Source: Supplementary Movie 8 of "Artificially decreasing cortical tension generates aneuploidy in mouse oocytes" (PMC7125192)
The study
The authors artificially lower the tension of the cortex of mouse oocytes, making the cells extra-soft, and use live imaging and biophysical measurements to test what this does during meiosis I. One tool is cVCA, a construct that forces Arp2/3-dependent actin nucleation at the cortex and removes myosin-II from it.

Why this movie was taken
It compares a control oocyte (left) with an oocyte expressing cVCA (right) during meiosis I. Blue is Histone(H2B)-GFP, labelling chromosomes; green is SiR-Tubulin, labelling microtubules; red, only in the right panel, is the mCherry-tagged cVCA construct at the cortex. The control outline is therefore not labelled. Live spinning-disk microscopy at 37 °C; each frame is a projection of 10 sections, 4 µm apart. Frames are 1 h apart, starting 1 h after nuclear envelope breakdown; no clock is printed. Scale bar 10 µm.

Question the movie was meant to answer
How do the spindle and the chromosomes behave over meiosis I in an oocyte with lowered cortical tension, compared with a control?

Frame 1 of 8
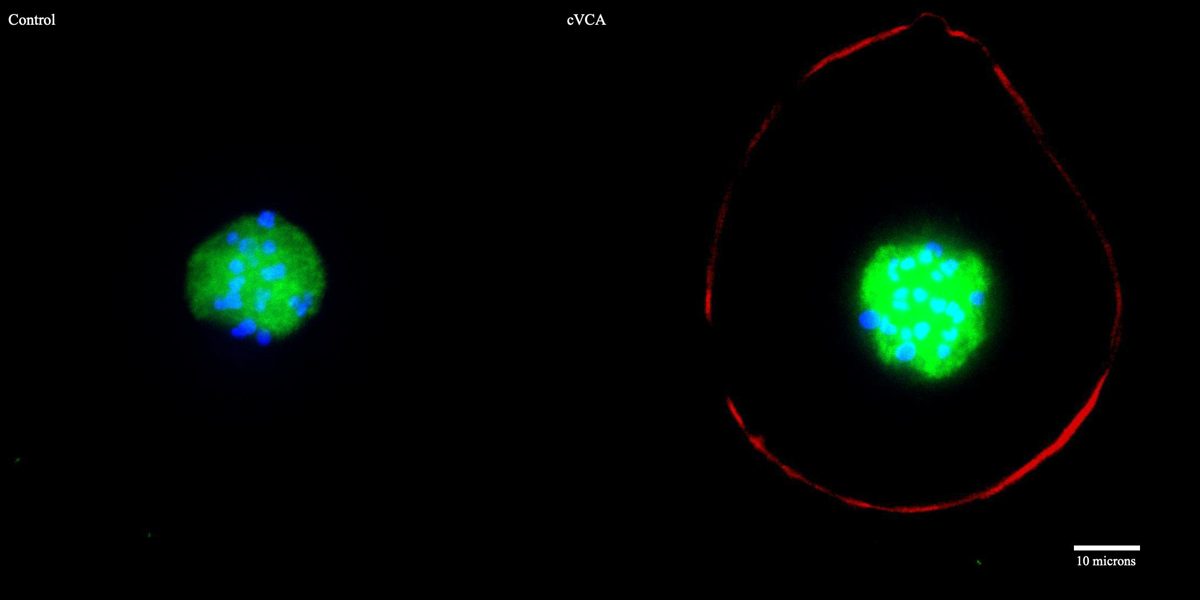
Both mouse oocytes are in early meiosis I, building a spindle without centrosomes. Normally, multiple microtubule-organising centres and microtubules nucleated around the chromosomes first make a disordered ball, which elongates into a bipolar spindle over several hours. The 20 bivalents congress to its equator, F-actin helps carry the spindle to the cortex, and anaphase sends half the chromosomes into a small polar body. Earlier work shows that cortical tension falls during this period as Arp2/3 thickens cortical actin and myosin-II leaves. cVCA exaggerates that softening, so the movie asks whether an extra-soft cortex disturbs the spindle or chromosomes deep inside.

One hour after nuclear envelope breakdown, neither spindle has an axis. In each cell, SiR-Tubulin marks a compact microtubule mass about 20 µm across, and H2B-labelled chromosomes are scattered through and around it, some at its edge, with no metaphase plate. The stronger tubulin signal with cVCA may reflect dye uptake rather than more polymer. The cVCA-bearing cortex is patchy and the cell is pear-shaped, tapering to a small bump; this fits a cortex too slack to round the cell, although one frame cannot prove it. Its microtubule mass still lies deep in the cytoplasm, away from the cortex. The control's cortex is unlabelled, so its shape cannot be compared.

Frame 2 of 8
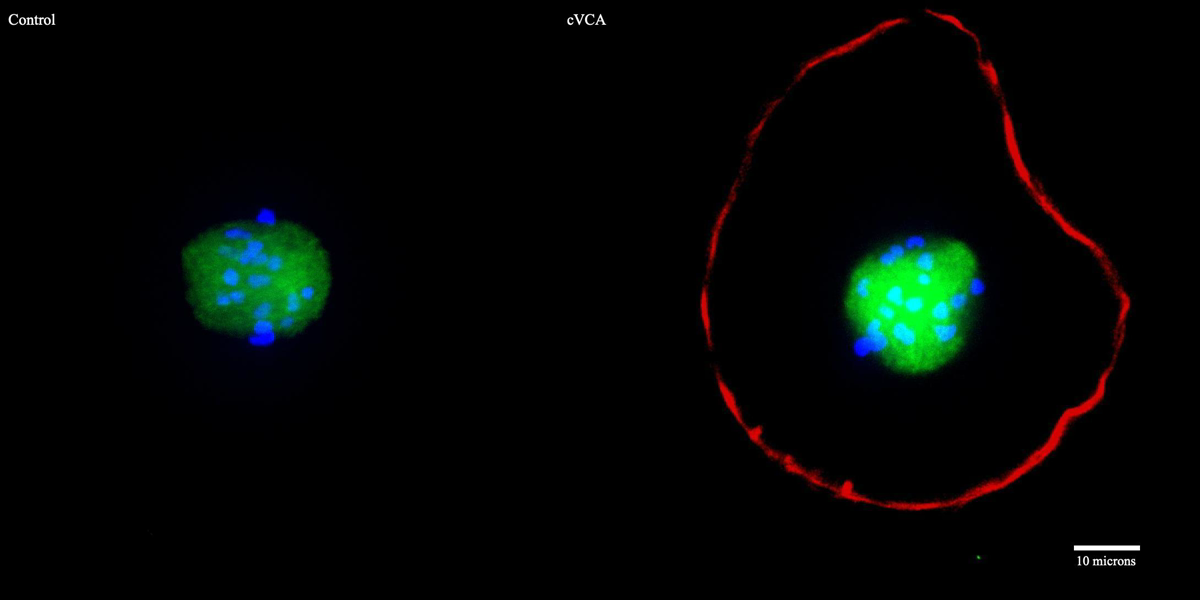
The extra-soft oocyte is now deforming: one flank of its cVCA-bearing cortex, almost straight an hour ago, has bent inward by roughly 5 µm and ends in a sharp corner, with a second, smaller dent just beyond it, while small folds have appeared on the opposite side. Myosin-driven tension normally pulls the surface smooth and round. With Arp2/3 actin replacing myosin-II, the cortex probably cannot resist bending, so this strengthens the earlier reading of a slack cell. The cVCA signal has risen most along this flank, suggesting more construct has accumulated there, although folding or focus could contribute.

Deep inside, spindle assembly is at a similar stage in both oocytes. The control's microtubule ball has widened slightly, to about 22 by 18 µm, perhaps the first hint of an axis; the cVCA ball has lost its corners and remains round. Chromosomes have shifted but form no plate in either cell, and some still sit at the microtubule edge, so this is not yet a cVCA defect.

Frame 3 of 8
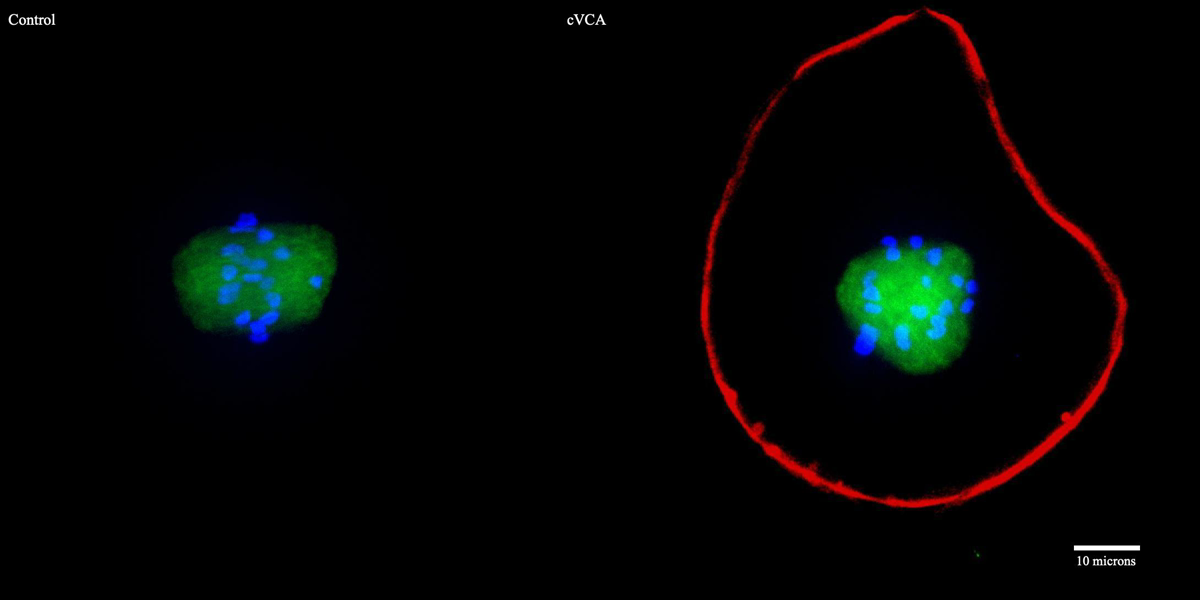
The control has now established a spindle axis, confirming last hour's hint: its microtubule mass has stretched to about 25 by 17 µm with blunt ends. Most chromosomes have gathered into a loose band across its middle, although one still lies toward a pole. In mouse oocytes, kinesin-5 sliding antiparallel microtubules apart drives this elongation, and chromosomes congress as bipolarity emerges.

The cVCA oocyte has no clear axis yet. Its mass remains about 21 µm across and has become angular, while more chromosomes lie around its periphery. That could mean delayed bipolarization, but a spindle viewed end-on, with chromosomes in an equatorial belt, would look similar in projection. One cell cannot decide between them.

Its cortex carries a more continuous cVCA signal, probably from further construct accumulation. The small folds have partly flattened and the sharp corner has rounded, but the inward-bent flank persists, so the overall deformation outlasts these finer wrinkles.

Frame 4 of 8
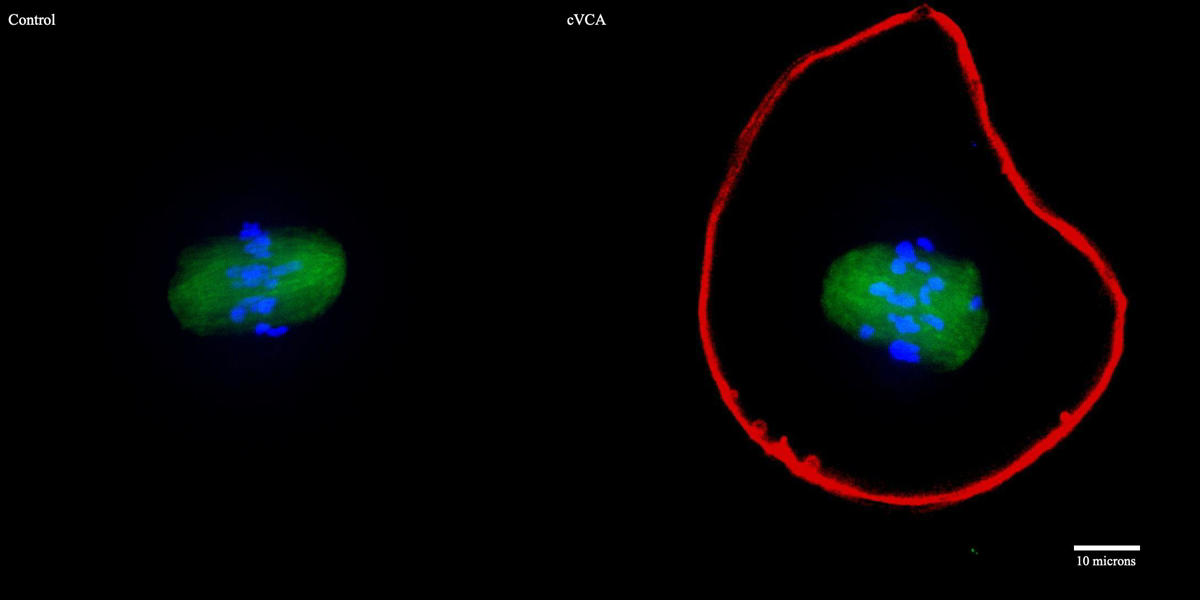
The cVCA oocyte has now built a bipolar spindle, so a slack cortex has not prevented bipolarization in this cell. Its microtubule mass has lengthened to about 25 by 17 µm with broad ends, and most chromosomes have gathered into a loose band across the middle. It resembles the control an hour ago, which fits a modest delay, but an end-on spindle tipping into view would also produce this change.

The control has advanced further: its spindle is now about 27 by 15 µm, with microtubule bundles running along the axis, and the chromosome near a pole has rejoined the others. In the cVCA cell one chromosome still sits near a pole and another lies off the band on the opposite side. At this stage these could simply be late congressers.

The inward bend of the cVCA cortex has deepened again by about 1 µm, so the surface is still yielding, and some folds on the opposite flank have rounded into small inward buds with hollow centres. Its spindle remains deep in the cytoplasm, with no clear migration yet.

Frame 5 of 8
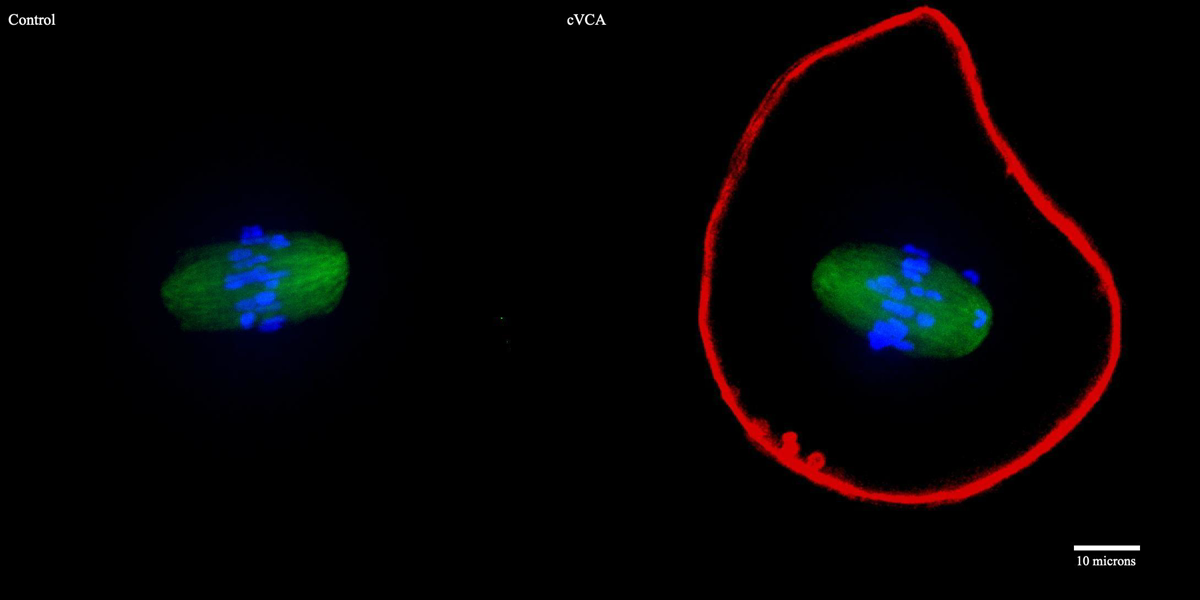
The cVCA oocyte has caught up in spindle shape but not in chromosome alignment. Its spindle is now a smooth barrel about 28 by 15 µm, nearly matching the control's 28 by 14 µm, so the slack cortex has not blocked elongation here. The control's bivalents form a single band about 9 µm deep, with none near a pole.

In the cVCA cell the chromosome on one side of the band has apparently rejoined it, yet two now lie off it in the opposite half: one close to the pole, the other just outside the microtubule edge. Hourly sampling cannot show whether the second left the band or is last hour's straggler, displaced. A polar chromosome in a fully elongated spindle begins to look like defective congression, although anaphase normally comes hours later, leaving time for correction.

The small inward buds of the cortex remain, two of them now with thicker cVCA-bearing rims, and perhaps pinching into vesicles, while the inward bend has slightly flattened. Neither spindle has clearly migrated.

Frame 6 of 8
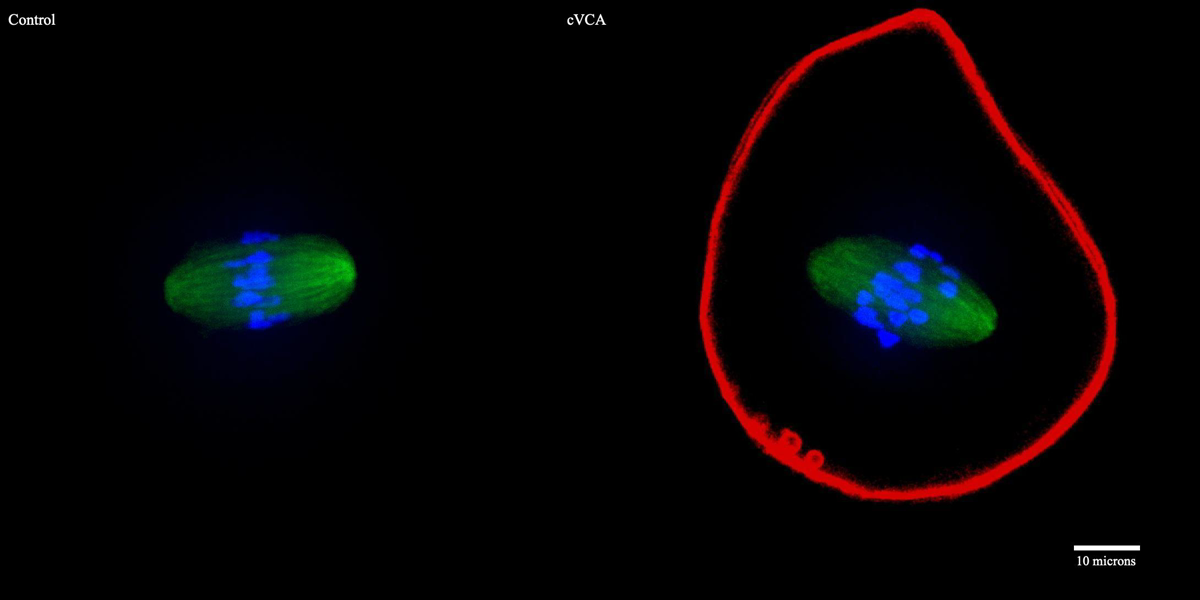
The cVCA oocyte is still able to correct chromosome positions: the bivalent that sat at the pole has left it, and none now lies there. The most likely reading is that it moved about 6 µm equatorward and is one of the two stragglers on the spindle's flank, although hourly sampling cannot establish identity. Congression is therefore slow or imprecise here rather than blocked, which weakens last hour's suspicion of a lasting polar defect.

Alignment remains poorer, however. The cVCA bivalents spread over roughly 14 µm of the spindle axis, while the control's have tightened to a band about 8 µm deep, probably as balanced pulling from opposite poles stabilises their attachments. Part of the cVCA spread is a slant: its chromosomes lie in a band about 10 µm deep, tilted roughly 30° from the spindle equator, with the stragglers at its leading end. Spindle tilt in depth could exaggerate the difference. The two spindles are otherwise similar, about 29–30 by 12–13 µm, each with a tapering pole where microtubule bundles converge.

The inward-bent cVCA flank has nearly straightened, so this deformation is reversible, but the ring-like buds persist. Neither spindle has clearly migrated or entered anaphase.

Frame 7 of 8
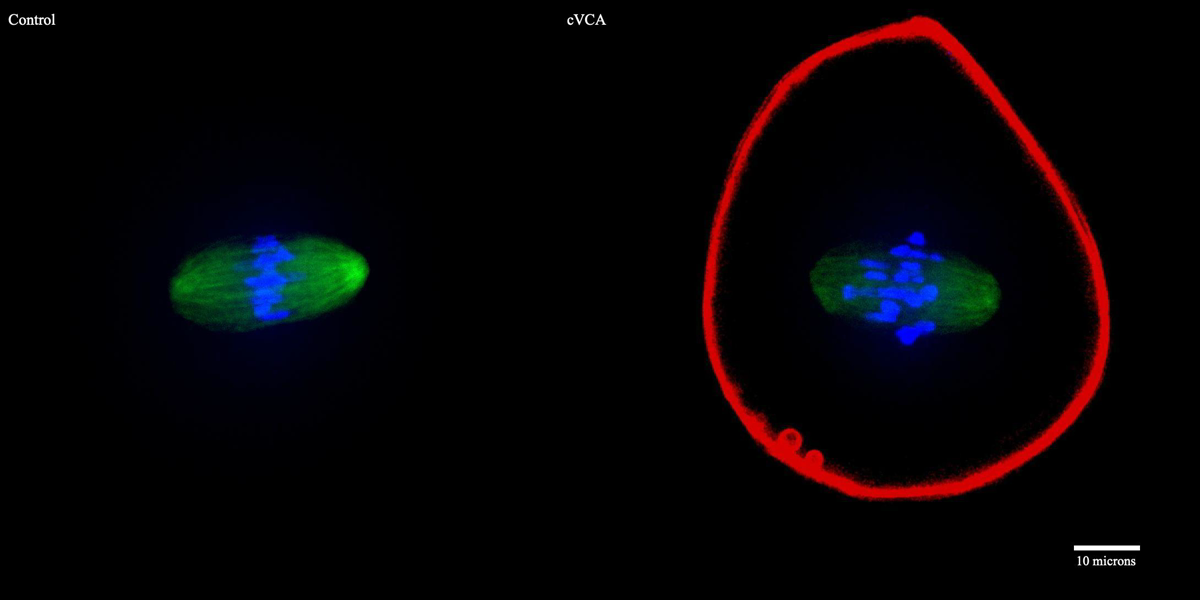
The cVCA oocyte has gained nothing in alignment over this hour: its bivalents still spread over about 15 µm of the spindle axis, much as before. What has changed is their arrangement. The two flank stragglers are no longer apart from the rest and the band no longer slants, but other chromosomes now reach into the opposite half, and two sit at or beyond the microtubule edge. Several look drawn out along the axis, and a thin bridge of chromatin links one piece, about 5 µm short of a pole, to the central mass. Kinetochore pulling is probably stretching the bivalents; disordered, asynchronous separation at anaphase onset is possible, but two distinct sets have not formed.

The control's chromosomes have instead packed into an almost continuous metaphase plate, still about 8 µm deep, with the outlying ones drawn inside the spindle.

Both spindles remain about 29–31 by 12–14 µm, so the cVCA problem is alignment rather than overall spindle size. The cVCA spindle has rotated roughly 15° but remains central, and its weaker SiR-Tubulin signal could reflect bleaching or focus. The cVCA cortex has smoothed further, apart from its persistent buds.

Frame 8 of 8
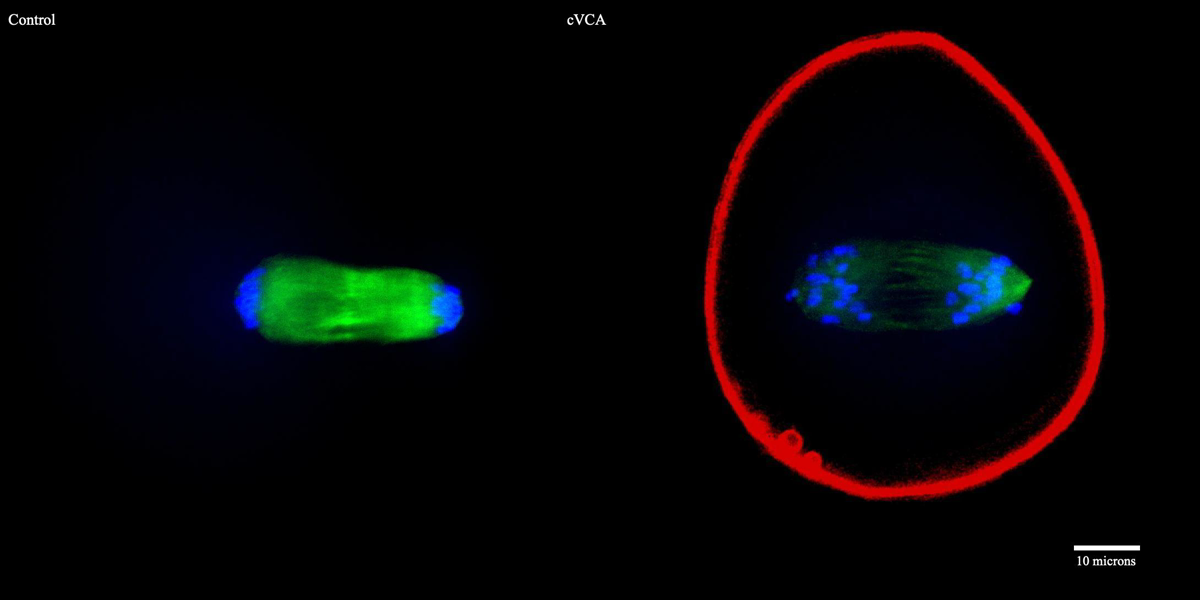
Both oocytes have entered anaphase I, but only the control is extruding a polar body. Faint diffuse H2B-GFP signal around its spindle outlines a body over 50 µm wide that narrows abruptly to a bud about 20 µm across. One compact chromosome cap lies in the main body and the other near the bud's tip, about 30 µm apart, with the slightly waisted midzone at the neck; microtubules still cross it, so division is unfinished. The spindle shifted about 12 µm this hour after little earlier movement, which resembles the 8–9 µm migration after anaphase onset known in mouse oocytes (PMC6168559), although the cell may also have moved.

The cVCA cell has separated its chromosomes despite poor alignment, probably because the oocyte checkpoint responds weakly to a few misaligned bivalents (PMC3898714). Its spindle has elongated to about 37 µm, but each group is scattered over 12–13 µm, with some chromosomes trailing and one at or beside each pole. The midzone holds no obvious laggard; equal segregation cannot be judged.

This spindle remains central, its poles roughly 7 and 11 µm from a cortex without bud or furrow. Too little cortical tension also prevents off-centring (PMC8987233), probably through lost traction. Late migration could still follow, or a more symmetric division.

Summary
A mouse oocyte builds its meiosis I spindle without centrosomes, aligns bivalents at the equator, then moves the spindle off-centre to divide unequally. At 1–2 h after nuclear envelope breakdown, both oocytes held rounded microtubule masses with scattered chromosomes. The control gained an axis by 3 h. The cVCA oocyte showed one by 4 h, a delay that spindle orientation could mimic, and matched the control's spindle size by 5 h. The control's chromosomes tightened into a plate about 8 µm deep by 6–7 h. In the cVCA cell a bivalent sat near a pole at 5 h and none did at 6 h, but the chromosomes stayed spread over 14–15 µm at 6–7 h. By 8 h both were in anaphase: the control with compact chromosome caps and a polar body being extruded around one half of its spindle, the cVCA cell with scattered groups on a central spindle and no bud. The cVCA cortex, pear-shaped from the start, bent inward from 2 h, most deeply at 2–4 h, and later smoothed as construct signal rose.

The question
In this pair, the cVCA oocyte assembles and elongates a near-normal spindle but aligns its chromosomes poorly, enters anaphase anyway within the same hourly interval, and keeps its spindle central. Frames 5–7 show the misalignment, and frame 8 shows scattered segregation and the positioning difference, since only the control has pushed half its spindle into a bud. The movie answers the question partly. It has one cell per condition, hourly sampling and flattened depth, so delay, chromosome counts and missegregation cannot be judged. The control cortex is unlabelled, so its shape is unknown until diffuse H2B-GFP outlines the bud at 8 h, and the movie ends before cVCA cleavage, so the symmetry of that division is unknown. Tension is not measured, and cVCA changes actin as well as myosin, so softness is not proven to be the cause.

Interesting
The cVCA cell rounds up towards anaphase: its inward flank has straightened by 7 h and bulges further outward at 8 h, although construct signal is then at its highest. Tension may partly recover, or osmotic pressure or cell rotation may change the outline. Confident in the shape change, unsure of cause; micropipette aspiration and myosin-II imaging at 4 and 8 h would test it.

Ring-like inward buds appear at one cortical site by 4 h and persist to 8 h. Arp2/3 actin may be driving membrane uptake, or slack membrane may be folding there. Moderately confident they are real structures; a membrane dye with extracellular dextran would show whether they seal.

In anaphase the cVCA chromosomes stay separate, while the control's merge into caps. Earlier misalignment or an earlier stage of anaphase could explain this. The misalignment itself might come from myosin-II: chased off the cortex, it could act in the cytoplasm or on spindle actin and disturb chromosomes. Diverting actin from the spindle is another possibility, though in zygotes cVCA left the spindle's actin cage unchanged (PMC4725770). Speculative; image myosin-II and spindle F-actin, inhibit myosin-II in cVCA oocytes, and soften the cortex without activating Arp2/3.

